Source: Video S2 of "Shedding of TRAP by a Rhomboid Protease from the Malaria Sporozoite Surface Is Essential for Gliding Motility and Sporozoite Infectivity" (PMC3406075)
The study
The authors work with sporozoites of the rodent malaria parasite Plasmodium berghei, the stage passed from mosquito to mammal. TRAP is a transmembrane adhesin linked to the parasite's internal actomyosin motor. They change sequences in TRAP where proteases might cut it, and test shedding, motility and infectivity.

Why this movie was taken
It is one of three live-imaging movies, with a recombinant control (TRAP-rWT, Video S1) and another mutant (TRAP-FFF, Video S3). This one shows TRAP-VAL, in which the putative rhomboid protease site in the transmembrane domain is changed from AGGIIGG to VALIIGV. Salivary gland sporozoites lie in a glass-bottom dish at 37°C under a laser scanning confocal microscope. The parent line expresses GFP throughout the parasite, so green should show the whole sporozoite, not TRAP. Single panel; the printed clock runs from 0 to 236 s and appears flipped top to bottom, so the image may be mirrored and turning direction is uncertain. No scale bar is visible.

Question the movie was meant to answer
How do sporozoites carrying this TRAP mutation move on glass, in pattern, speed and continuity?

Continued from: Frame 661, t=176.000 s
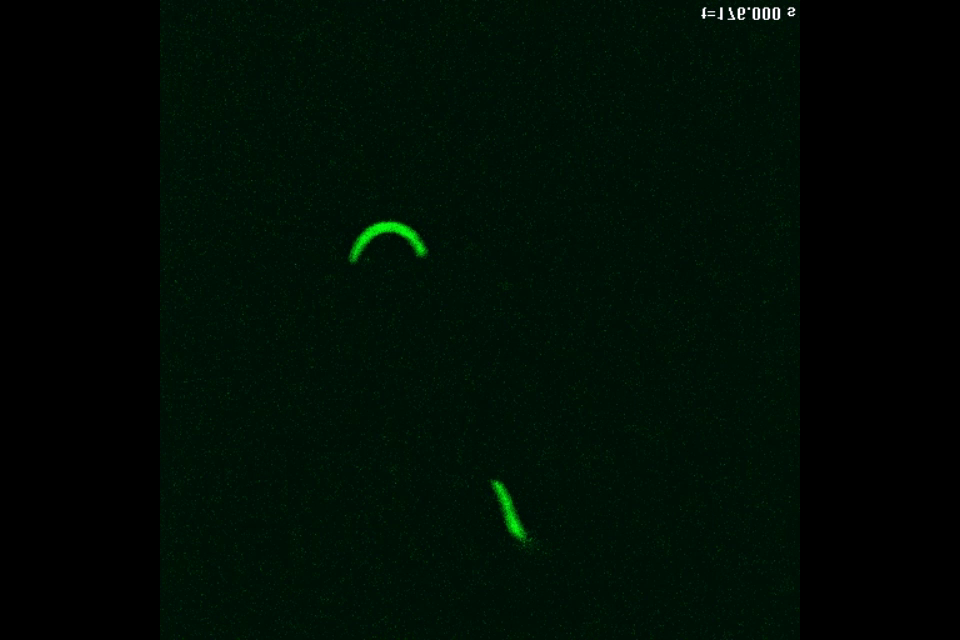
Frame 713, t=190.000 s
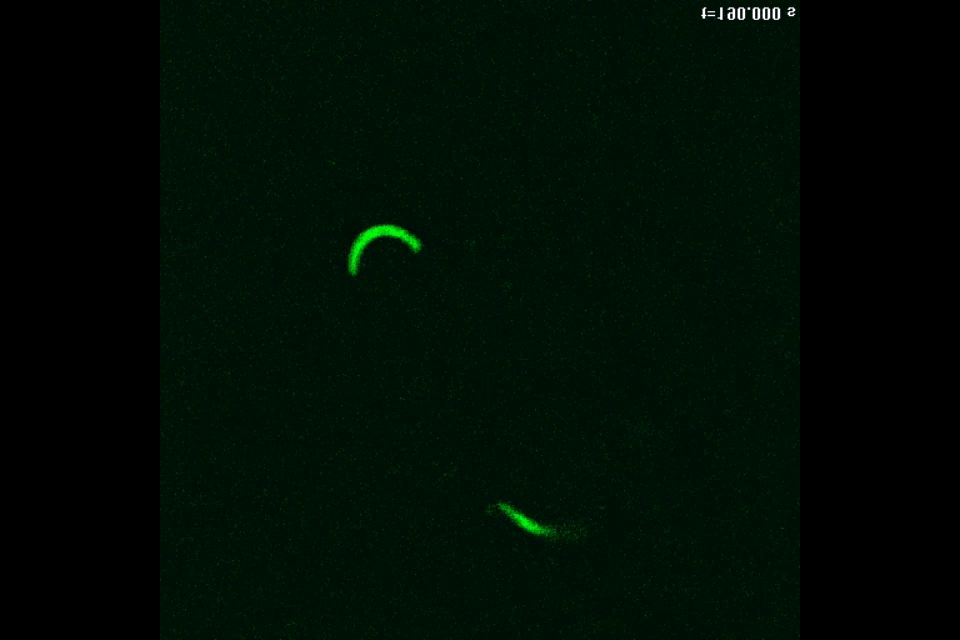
The flat sporozoite moves in two small steps separated by a hold, so the release of its rear contact at 168–176 s has not led to sustained circling. It advances slightly by 178 s, stays almost still until 186 s, then creeps on by 190 s. The same end still leads. Its front and middle gain about 12% of a body length and its rear only about half that, so the whole cell turns along its arc with the rear lagging, at only about 0.1 µm/s if 11 µm long. Re-formed grip through poorly shed VAL-TRAP could brake it, as could intermittent engagement of the motor with its adhesins.

The second sporozoite pivots on a small contact instead of resuming its glide. Its rear shifts forward as the visible body shortens by 182 s, through slippage, tilting or both. The body then swings sideways and more returns to focus by 190 s, its middle sharp and both ends dim. That pattern suggests the grip now lies near mid-body, the reverse of its earlier arch, so contact sites are still being exchanged.

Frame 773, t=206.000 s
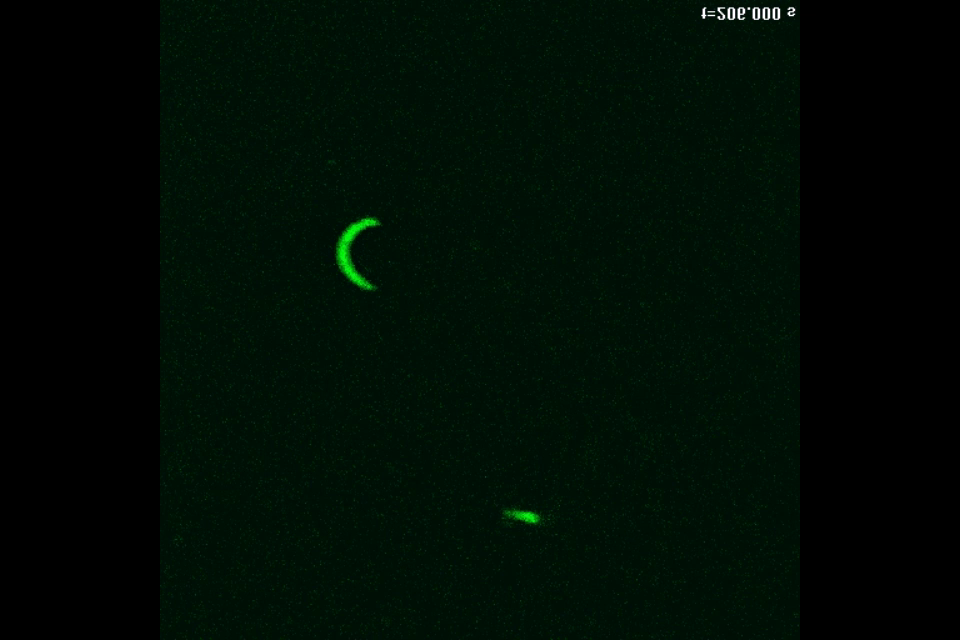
The flat sporozoite goes through another forward–back–forward cycle before its largest advance in over a minute, so its motor can still move the whole cell but not steadily. The same end leads and has come round to face its neighbour. The cell creeps until 194 s, advances about 13% of a body length by 198 s, and gives back most of that by 202 s. It then turns roughly 50° along its circle by 206 s, nearly all of it after 204 s, when the body moves near 1.3 µm/s for an 11 µm cell, a brief burst within the wild-type range. The rear travels about twice as far as the front and the body shifts outward, so it probably swung partly around a front contact after the rear let go. Elastic rebound from slowly released VAL-TRAP could cause the backslip, as could alternating motor pull on an uncoordinated contact.

The second sporozoite's far end briefly nears focus at 192 s, then disappears. About a third of the body stays visible, swinging in place, so the cell has probably tilted up on a small contact again without gliding.

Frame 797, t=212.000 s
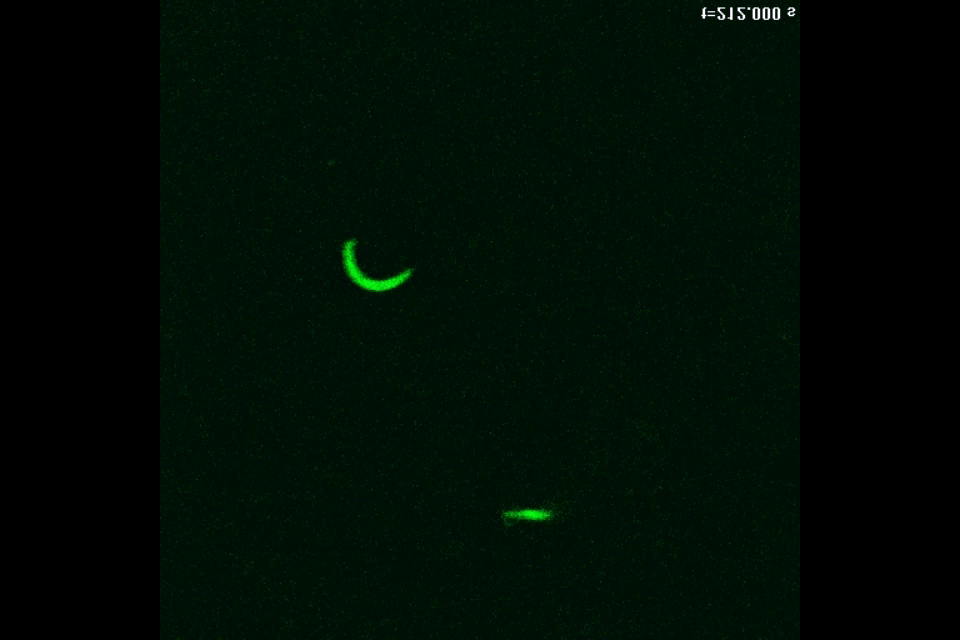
The flat sporozoite now comes closest to the normal circular glide, so a parasite with VAL-TRAP can briefly coordinate grip, pull and release along its whole body. With the same end leading, it advances by roughly a third of a body length, and the rear follows the front's path around nearly the same circle without slipping back. Progress is uneven: near 1 µm/s until 208 s, then about 0.3 µm/s until 210 s, then faster again, assuming an 11 µm cell. After 210 s the front gains more than the rear while the crescent keeps its shape, so the cell swings slightly about its rear as it advances, which suggests some rear drag. Slow TRAP release could cause that drag, as could uneven motor engagement. Unlike the advance to 206 s, most of this one needs no swing around an end contact, and it weakens any idea that VAL blocks release outright.

The second sporozoite pivots slightly around a nearly fixed near end while more of its body enters focus, probably tilting back toward the glass without gliding.

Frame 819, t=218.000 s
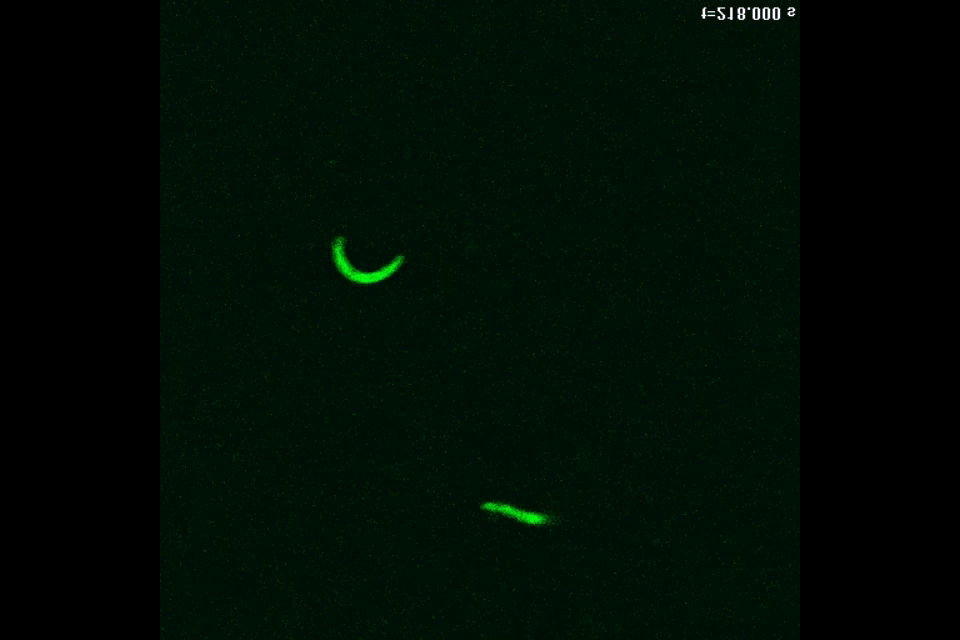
The near-normal circling does not last: the flat sporozoite inches on, slips back, then skids as a whole, so this mutant parasite loses coordinated grip even without one adhesion locked in place. By 214 s both ends advance along the arc, the front by less than a tenth of a body length. By 216 s much of that is lost. By 218 s the body shifts about an eighth of a body length, near 0.7 µm/s for an 11 µm cell. The middle goes backward while the front moves inward and the rear outward, so the cell leaves its own curve instead of reversing along it. Most contacts have probably slipped, through recoil around a remaining grip or because adhesion is weak. Permanent sticking by uncut VAL-TRAP would not predict this.

The second sporozoite stays tilted through 214 s, then lays its near end down toward its neighbour. The visible body lengthens by about a third while the far part shifts little, which suggests resettling rather than gliding.

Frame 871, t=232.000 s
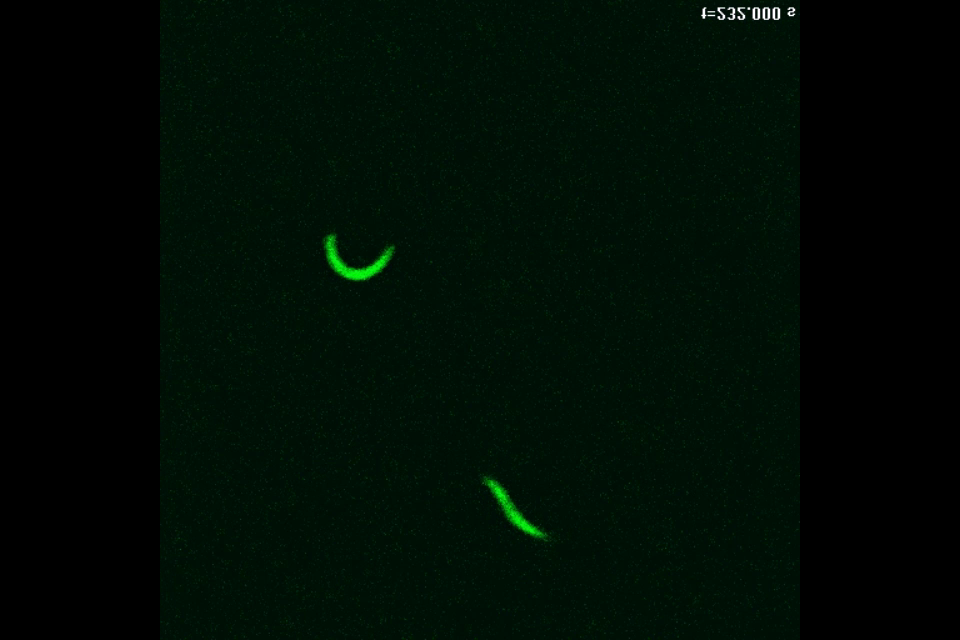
The flat sporozoite shuttles back and forth along its own arc, so its motor still moves the whole body but yields almost no net travel. From 218 to 222 s it slides rear-first by about 16% of a body length, mostly after 220 s. It holds until 224 s, then turns forward by about 27° to 228 s while its middle hardly moves, so this step is mostly a pivot. Between 228 and 230 s it lurches front-first by about a fifth of a body length, near 1 µm/s if 11 µm long, and by 232 s it has slipped back almost as far. The crescent keeps its shape, so this is not arching or stretching, and it finishes shifted sideways by under a tenth of a body length, so its contacts slip. A tether of unshed VAL-TRAP could pull the cell back, but the similar speeds both ways fit reversing motor pull as well. In other work, sporozoites lacking TRAP show similar "patch gliding" [PMC8557484], which is rare in wild-type salivary gland sporozoites [PMC12583564].

The second sporozoite changes little until 228 s, then swings about 25° by 232 s. Its ends move in opposite directions as more of its length enters focus, so it probably pivots on a mid-body contact while flattening, as suggested at 190 s, without gliding.

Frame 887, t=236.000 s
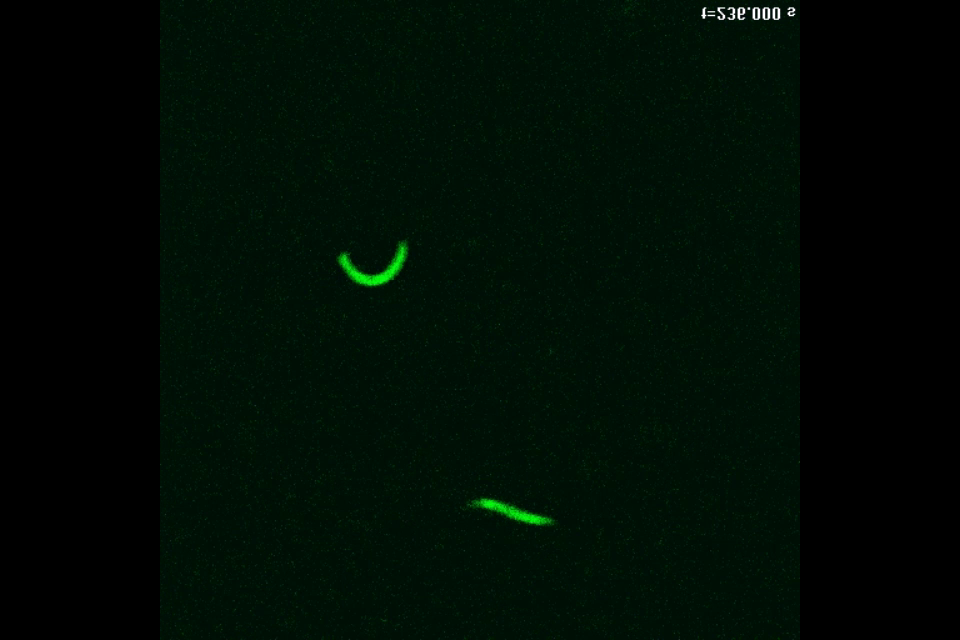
The flat sporozoite ends with another brief forward lurch, so its motor and adhesions still work together at times without sustained circling. It holds or slips back very slightly until 234 s, then advances with the end nearer its neighbour leading, apparently the same front as at 206–212 s. This repeats the lurch at 228–230 s and brings the cell back to nearly the same orientation. Its rear and middle travel about a fifth to a quarter of a body length and the front about 15%, near 1.2 µm/s if 11 µm long. The whole crescent also shifts sideways, so it probably swung partly around a front contact, as at 206 s.

The second sporozoite turns about 30°, faster after 234 s, its ends moving oppositely around a nearly fixed middle. This supports a mid-body pivot without gliding.

Across the movie, adhesions turn over, so VAL-TRAP does not lock these cells down. Their halting, reversing motion fits delayed TRAP release or poorly coordinated adhesion. Two cells without TRAP imaging cannot separate these; shedding assays and the control are needed.

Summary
A sporozoite glides when its internal motor moves actin rearward, adhesins such as TRAP pass that force to the substrate, and the adhesions then let go. These two TRAP-VAL parasites still grip, pull and release, but seldom in a steady sequence. The flat cell creeps, pauses, arches between end contacts (about 80–94 and 134–144 s) and slips back repeatedly; about a quarter of all its movement is backward. At 112–114 s it pivots about 50° near its middle when one contact gives way. It moves as a unit at 168–176 s and comes closest to smooth circling at 206–212 s, before slipping and shuttling, with forward lurches at 228–230 s (lost again by 232 s) and 234–236 s. Its crescent turns through slightly more than one full circle overall. The second cell mostly tilts and pivots. It slides briefly toward its neighbour at 54–60 s and slowly away from it at about 132–154 s, then loses flat contact and ends pivoting about its middle. Adhesions therefore turn over. Delayed TRAP release or poorly coordinated adhesion remain possible causes.

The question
The movie answers this for two cells. One TRAP-VAL sporozoite follows a circular path discontinuously, with halts and reversals. Its net progress averages roughly 0.1 µm/s, assuming an 11 µm body, about tenfold below the 1–2 µm/s usual on glass [PMC12884444]. Its bursts reach about 1–1.3 µm/s but last only 2 s or so (204–208, 228–230 and 234–236 s), so continuity is affected more than peak speed. The second sporozoite manages only short or slow slides, otherwise tilting and pivoting (90, 206 and 232–236 s). In the control movie (Video S1), several TRAP-rWT sporozoites trace repeated circles. Measured the same way, they move at a median of about 0.10 body lengths per second, against about 0.02 for the flat TRAP-VAL cell, although they too pause at times. The difference is clear between these movies, but two mutant cells cannot describe a population, and GFP does not report TRAP cleavage. Back-and-forth motion is rare in wild-type salivary gland sporozoites and common without TRAP [PMC12583564], so faulty adhesion is as good a reading as failed release.

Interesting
1. The flat cell keeps a net direction despite reversals: the same end leads around the circle. Its polarity may persist while contacts recoil. I am fairly confident in the direction, less in recoil. An apical marker and traction force imaging could test it.

2. The flat crescent opens when its front advances against a lagging rear (94–104 and 146–150 s). It is also tighter at 236 s than at 0 s: its apparent radius of curvature falls by more than a third, mostly by about 80 s. The pellicle may store and return elastic energy between contacts. Confidence is moderate, because tilt also changes apparent curvature. Fast three-dimensional imaging with reflection interference contrast would separate bending from lift-off.

3. The second cell looks nearly straight or slightly S-shaped at 150 and 236 s, and does not circle. It may be rolled, placing its curve out of the glass plane, or truly less curved. A faint appendage appears beside the same end from the first frames onward, before any sliding, so it is probably carried by the cell, as a membrane tether, bleb or debris. Confidence is low. Volume imaging with microtubule and membrane dyes, across many control and mutant cells, could test both.

